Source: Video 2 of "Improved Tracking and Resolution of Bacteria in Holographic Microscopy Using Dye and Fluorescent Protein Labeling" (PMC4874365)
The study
The authors use a custom off-axis Mach-Zehnder digital holographic microscope (100x, NA 0.7 objectives) to image bacteria and microalgae with and without dyes or a fluorescent protein, and test how labelling affects amplitude and phase images.

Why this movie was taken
It is the dyed half of a pair with Video 1 (undyed cells). It shows live Vibrio alginolyticus, a small (about 1 × 2 µm), motile marine bacterium with a single polar flagellum, incubated with NanoOrange, a protein-binding dye absorbing around 460 nm, and placed in motility medium at room temperature. Single greyscale panel: amplitude reconstructed from holograms, equivalent to transmitted light, not fluorescence. Illumination was 488 nm. The matching figure shows one fixed reconstructed z-plane over time, at 7 frames per second (0.14 s apart); the movie is presumably the same, but this is not stated, and some of its frames are repeats. No clock or scale bar is printed; the scale of this file is not given.

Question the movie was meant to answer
How do NanoOrange-labelled cells appear in amplitude images over time, in and out of the reconstructed plane, for comparison with undyed cells?

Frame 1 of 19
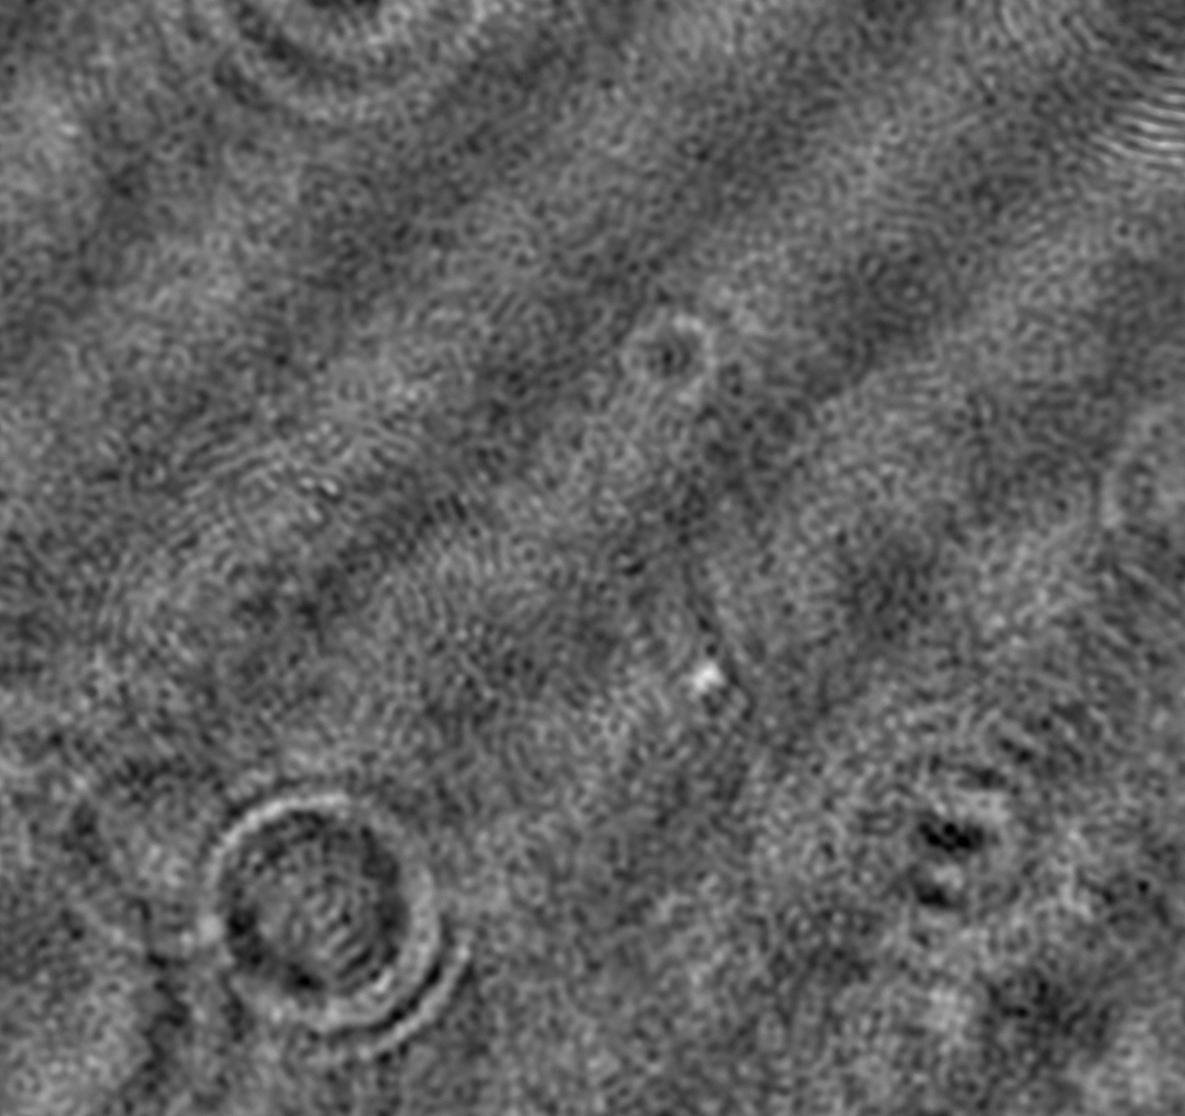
Vibrio alginolyticus is a rod-shaped marine bacterium that swims with a single polar flagellum. From other work, its motor is driven by sodium ions flowing into the cell: turning one way it pushes the cell forward, and in reverse it pulls the cell backward, often followed by a flick that reorients the body. Swimmers therefore move freely in depth and cross any one plane only briefly. Unstained, such a small cell absorbs almost no visible light and mostly delays it, so it gives weak amplitude contrast. NanoOrange binds cell protein and absorbs near 460 nm, so it should still take up some 488 nm light; the experiment asks whether that makes cells easier to see in amplitude, in and out of the plane.

The cells here seem to be spread through depth. A dark, two-lobed body with faint fringes at lower right is probably a cell near the plane, and the compact bright spot near the centre may be another slightly defocused. The small ring with a dark core above it, and the broad rings at lower left and the top edge, fit scatterers progressively farther from the plane, though some could be debris rather than cells. Bright and dark centres both occur, so defocus as well as absorption shapes contrast. A single frame cannot show which cells are swimming, and the flagellum is not resolved.

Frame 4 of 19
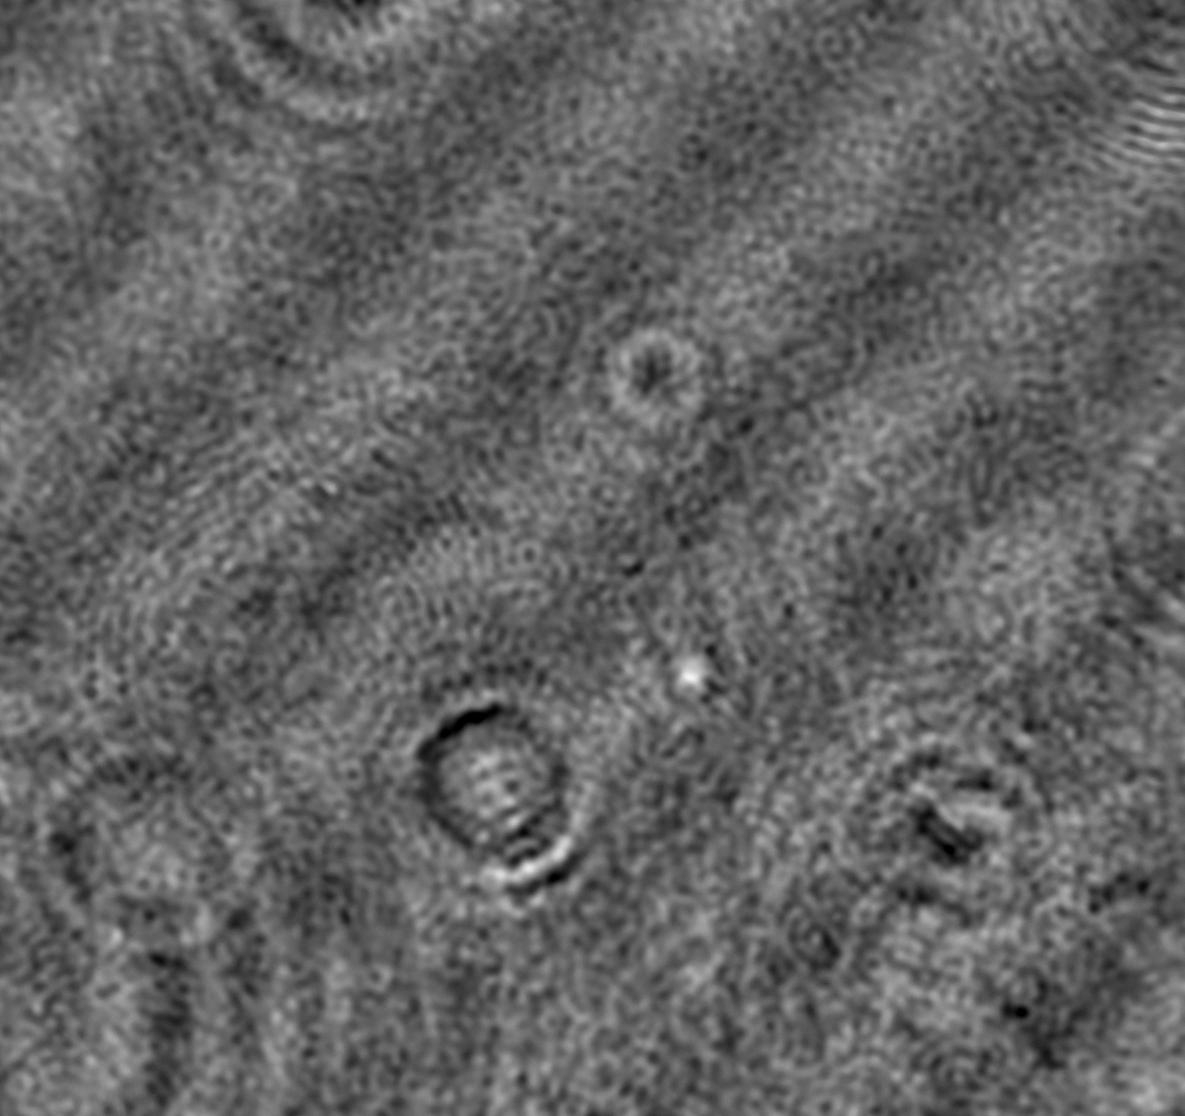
One cell is making a sustained run that carries it obliquely through the medium and toward the reconstructed plane. The broad ring at lower left, which I had left open as possible debris, travels steadily up and rightward toward the field centre, by more than its own width, while shrinking by roughly a fifth, as expected of a scatterer whose defocus is falling. Its straight, directed path points to flagellar propulsion, though without a resolved flagellum we cannot tell pushing from pulling. Its rings grow stronger on two opposite sides, probably because the rod-shaped body is tilted and scatters unevenly.

The small ring and the bright spot shift much less, so they could be drifting, diffusing or swimming slowly. The two-lobed cell at lower right stays in place while its dark lobes rearrange into an oblique bar, so it may be turning or rocking, perhaps stuck to a surface. The ring at the top edge barely moves, which fits an attached cell or debris.

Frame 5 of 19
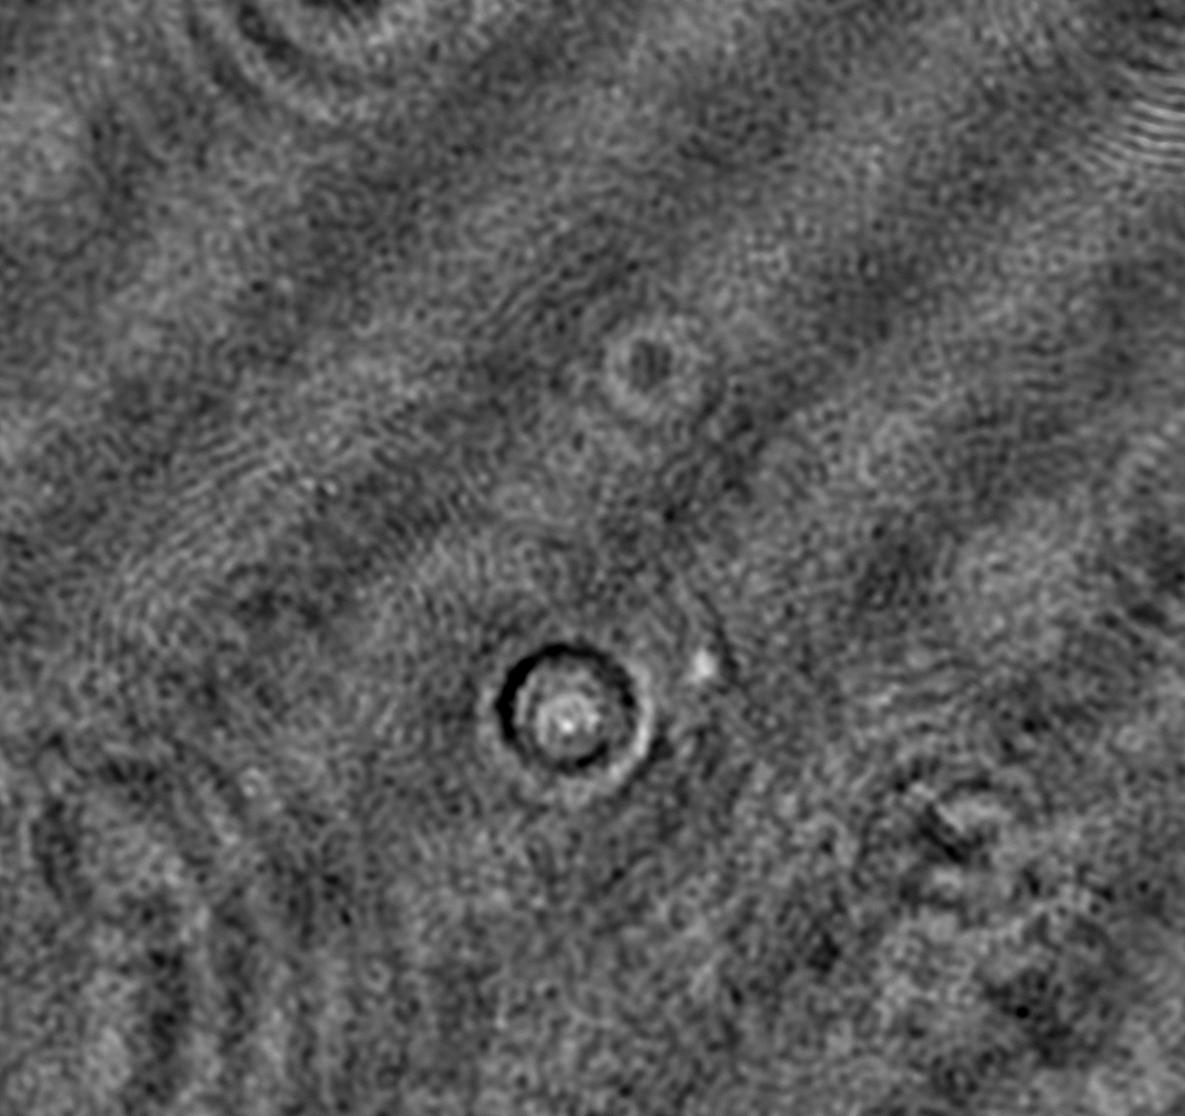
The swimming cell continues its run on nearly the same heading, moving up and rightward by roughly four-fifths of its dark ring's width in one step. Nearby cells or particles shift far less and not all in the same direction, so bulk flow cannot explain this run; flagellar thrust can. The ring tightens by about a tenth, so the cell is probably still nearing the plane.

Its lopsided arcs have become an almost closed dark ring around a bright core. The rod has probably changed its tilt, perhaps because the body wobbles as it counter-rotates against the flagellum, although changing defocus could contribute. The bright core shows that defocus still dominates its contrast, so dye absorption cannot be read from it.

The small ring widens and fades slightly, consistent with slow drift in depth. The cell at lower right stays in place while its dark bar weakens, still compatible with an attached, rocking cell.

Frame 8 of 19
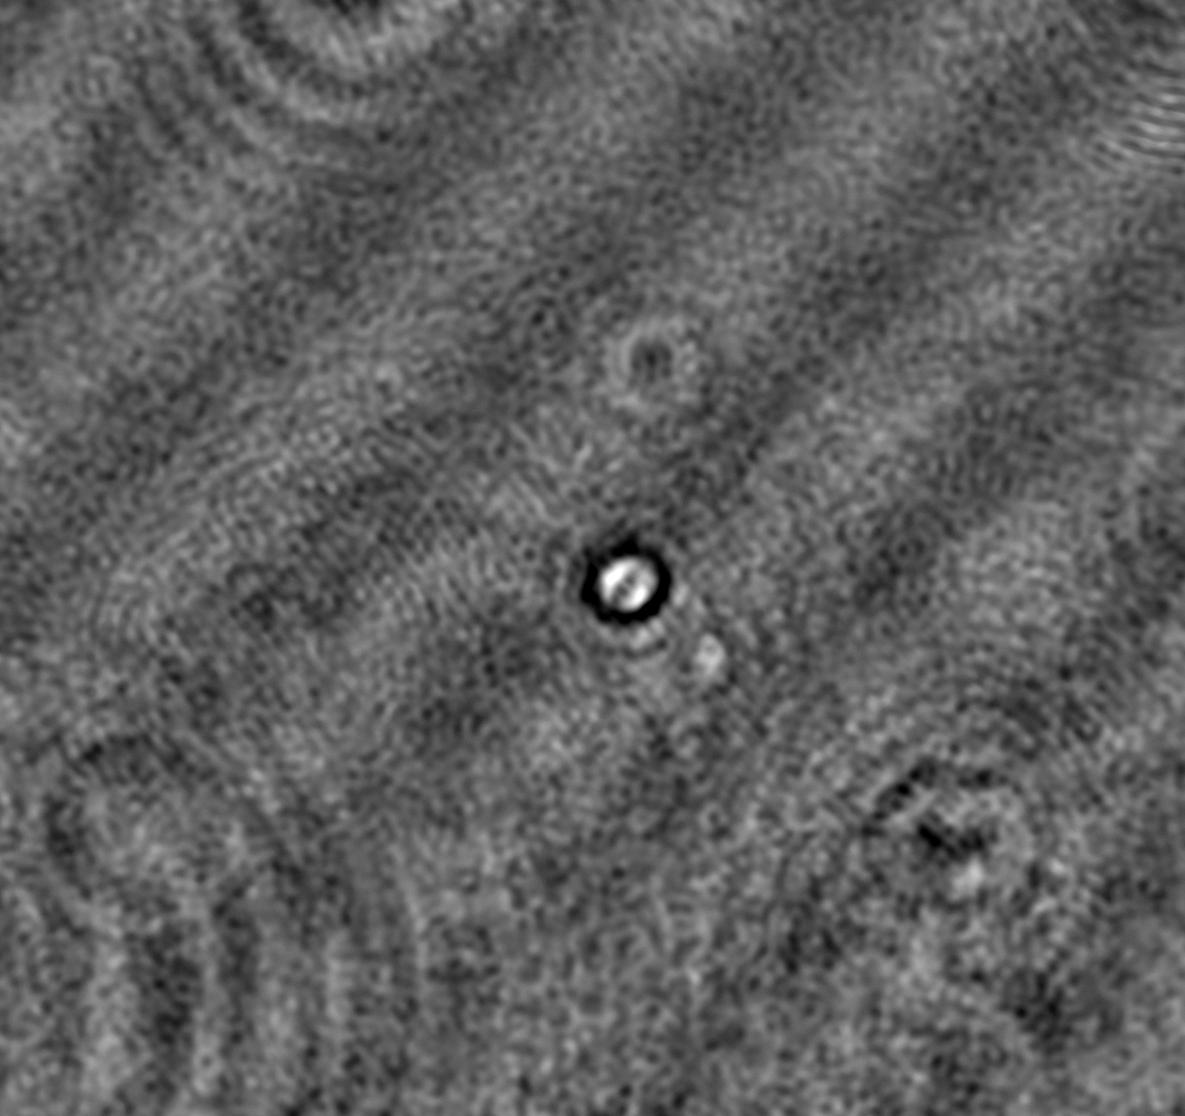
The swimming cell keeps closing on the reconstructed plane, passing the bright spot and moving toward the small ring. Its dark ring contracts by about a fifth at each of the two steps, to about three-fifths of its starting width, and the scattered light gathers into a much stronger dark rim around a bright core. Its path also steepens by roughly 20 degrees at the first of these steps, so the run has begun to curve. Sustained flagellar thrust best explains this directed approach, with no reversal or sharp flick visible. The sideways step is longer at the end, but uneven frame timing could cause that as easily as a change in speed, and ring width is not calibrated to depth, so the true speed stays unknown.

The core has just become two bright lobes flanking a thin oblique dark line, possibly the first trace of the elongated rod and its orientation, though defocus fringes could produce the same pattern. Bright-core contrast still reflects phase and defocus at least as much as NanoOrange absorption.

The bright spot shifts slightly, broadens and dims, consistent with a small depth change. The lower-right cell stays put, its dark pattern still rearranging.

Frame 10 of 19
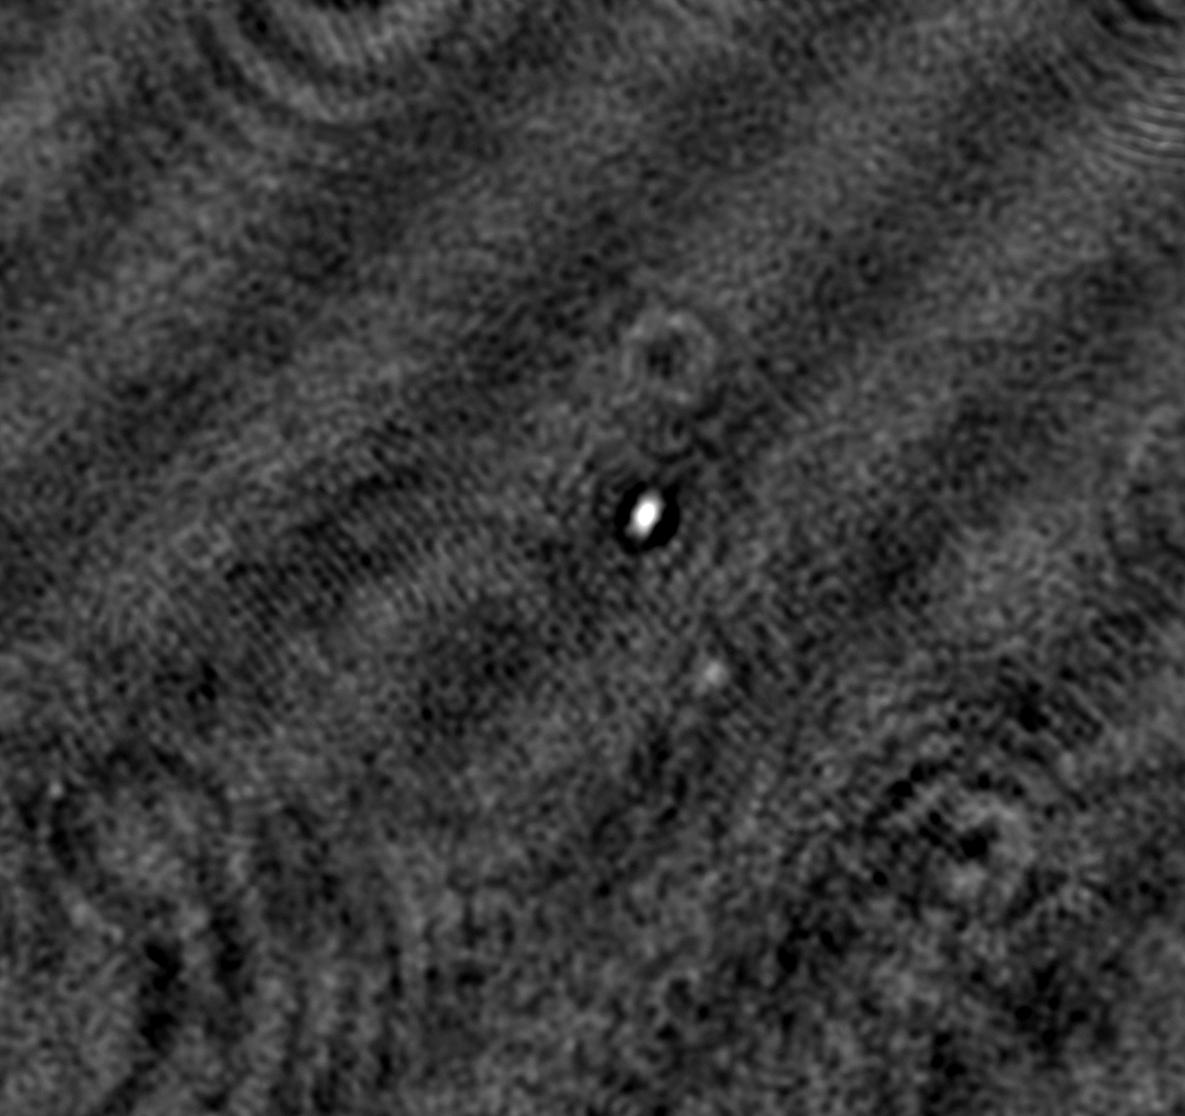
The swimming cell has almost reached the reconstructed plane, and its rod shape now dominates the signal. The wide bright core with two lobes has collapsed into one compact, elongated bright body inside a narrower dark halo. Its long axis lies roughly along its latest displacement, as expected for a rod driven by a flagellum at one pole. The path has become steeper, with less rightward movement than before, so the cell has probably curved gently; no reversal or sharp flick is evident.

The bright body probably means the cell's higher refractive index is concentrating light like a tiny lens, slightly out of focus. NanoOrange absorption alone would darken it, so phase effects still outweigh any dye effect here.

The small ring shifts and widens a little, while the bright spot drifts slightly the opposite way, consistent with slow, independent motion. The lower-right cell stays put as its dark bar condenses into a spot, still compatible with rocking in place. The overall darkening is probably display rescaling, not dye uptake.

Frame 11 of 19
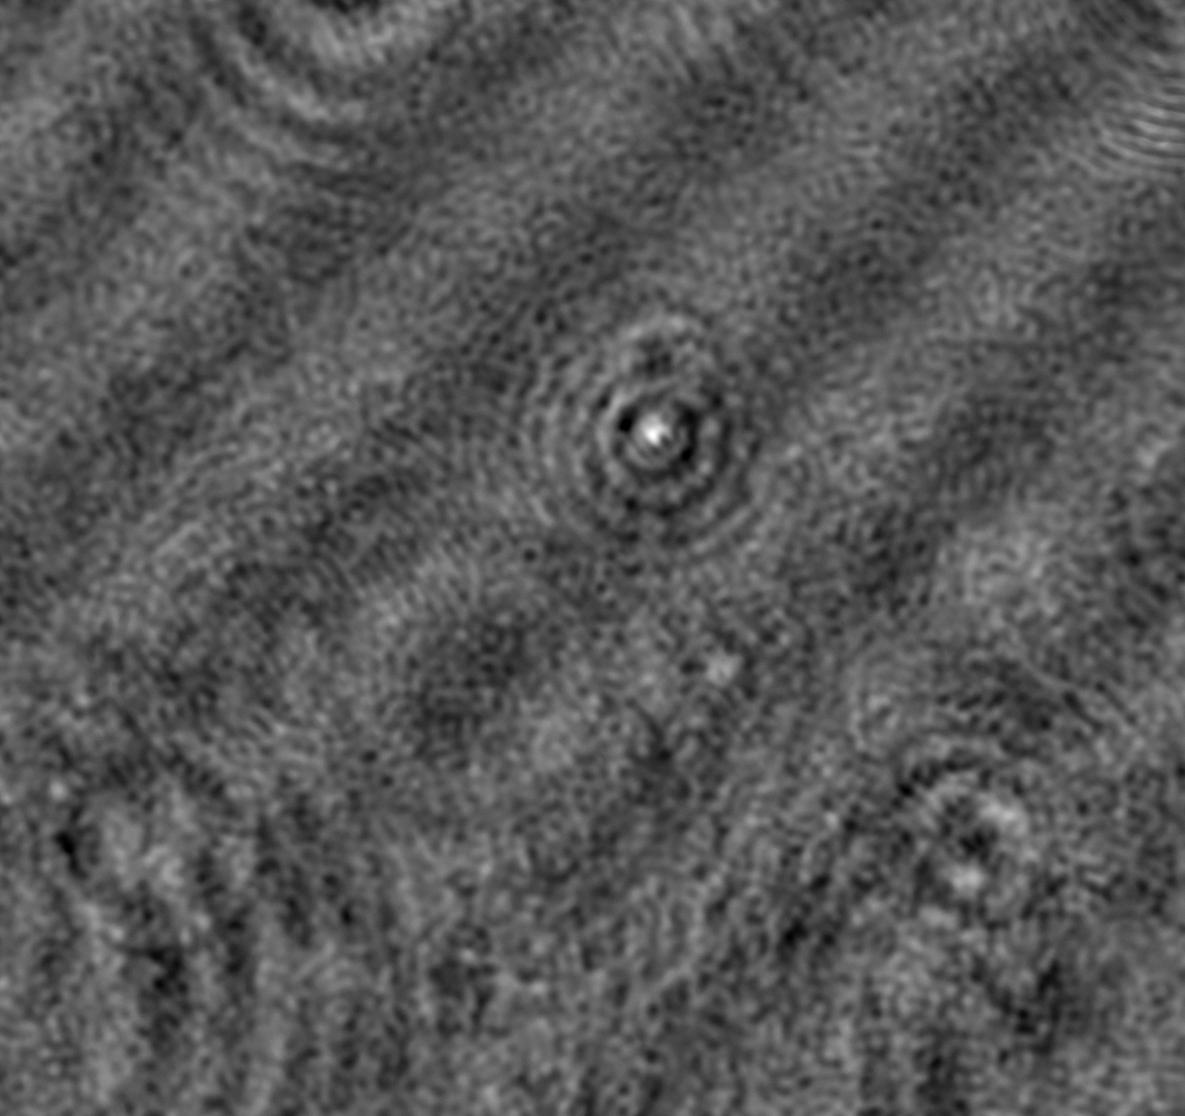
The swimming cell has probably passed through the reconstructed plane and is now leaving it on the far side. Its compact rod-like image has given way to a weaker bright core surrounded by several fine, closely spaced rings, unlike the single broad dark ring around a wide core seen on approach. That asymmetry fits a phase-shifting body seen from the opposite side of focus. The cell keeps its steep heading and moves more than the length of its previous bright image, so sustained flagellar thrust is the simplest explanation. A turn back in depth cannot be excluded from one plane.

The crossing itself falls between frames, so we miss the moment when NanoOrange absorption would be least mixed with defocus. The off-centre core and uneven dark rim suggest a still-tilted rod, although overlap with the neighbouring small ring may distort them.

The bright-spot scatterer shifts only slightly, and the lower-right cell stays in place, so bulk flow is not carrying the swimmer.

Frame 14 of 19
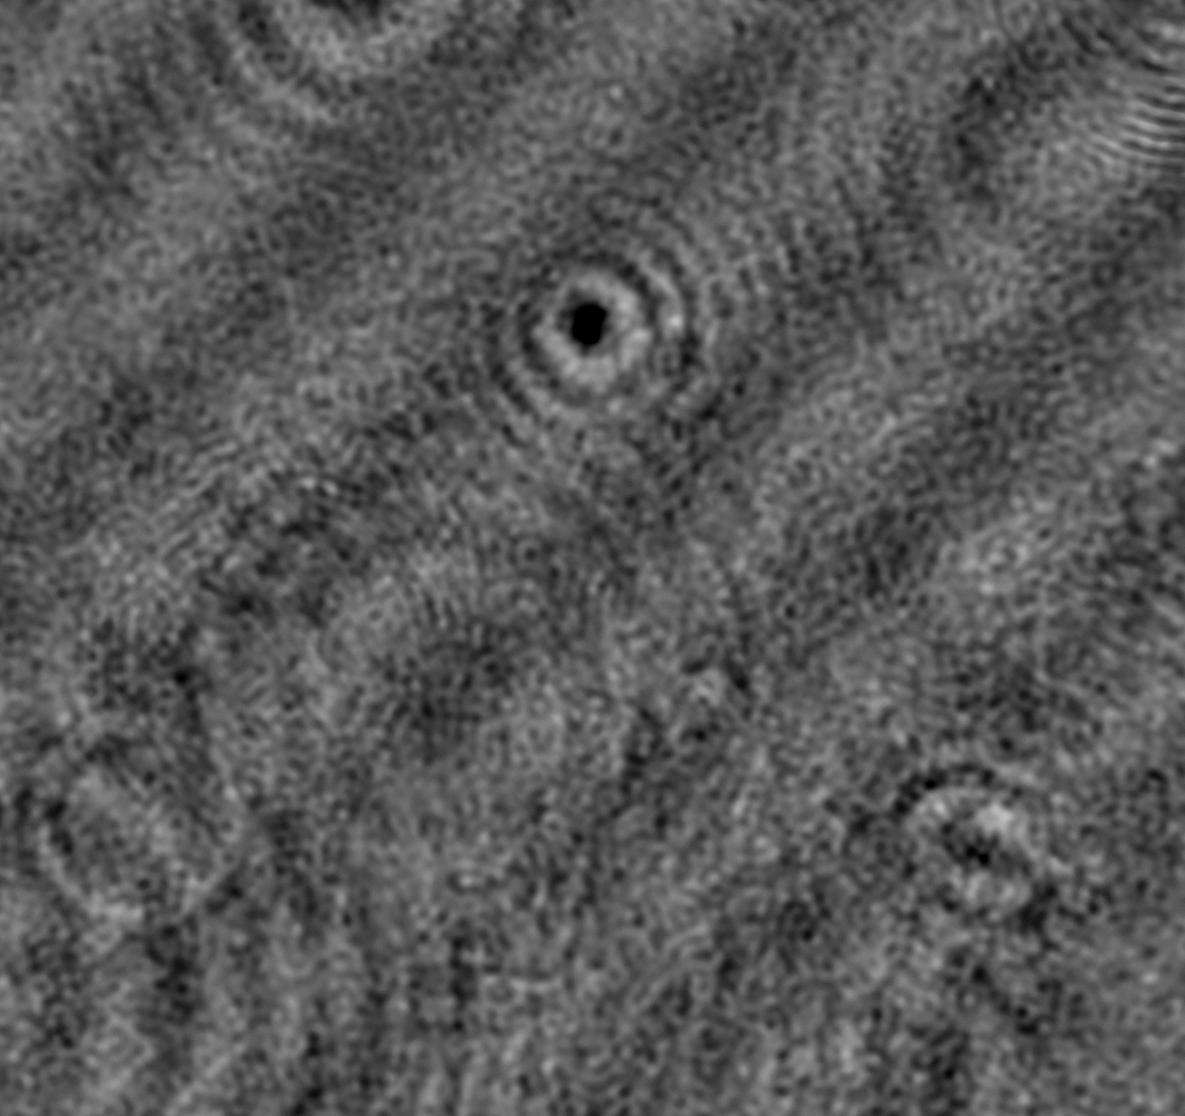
The swimming cell is still under way and moving off on the far side of the reconstructed plane. Its bright core has inverted into a dark one inside a bright ring, and both widen by the current frame, as expected if defocus is growing again. Bright on approach and dark on departure is the behaviour of a body that mainly delays light, which strengthens the reading that it crossed the plane. The core is clipped to black on display, so its depth of darkness cannot be used to judge NanoOrange absorption.

The cell's path now bends up and leftward, more so in the last step, so the run is curving; no reversal or abrupt flick is resolved. Nearby surface drag could cause this, but no surface is visible.

A second, much fainter object has come in from the top edge on the right. Its broad rings sweep down and rightward, on a course unlike the first cell's and with a longer step, so it is probably another cell swimming far from the plane rather than debris carried by flow. Some of the extra arcs beside the first cell probably belong to the small-ring scatterer.

The lower-right cell stays in place as its core lengthens into an oblique bar again, supporting rocking. The bright spot fades, and the large faint ring at lower left becomes clearer, still far out of plane.

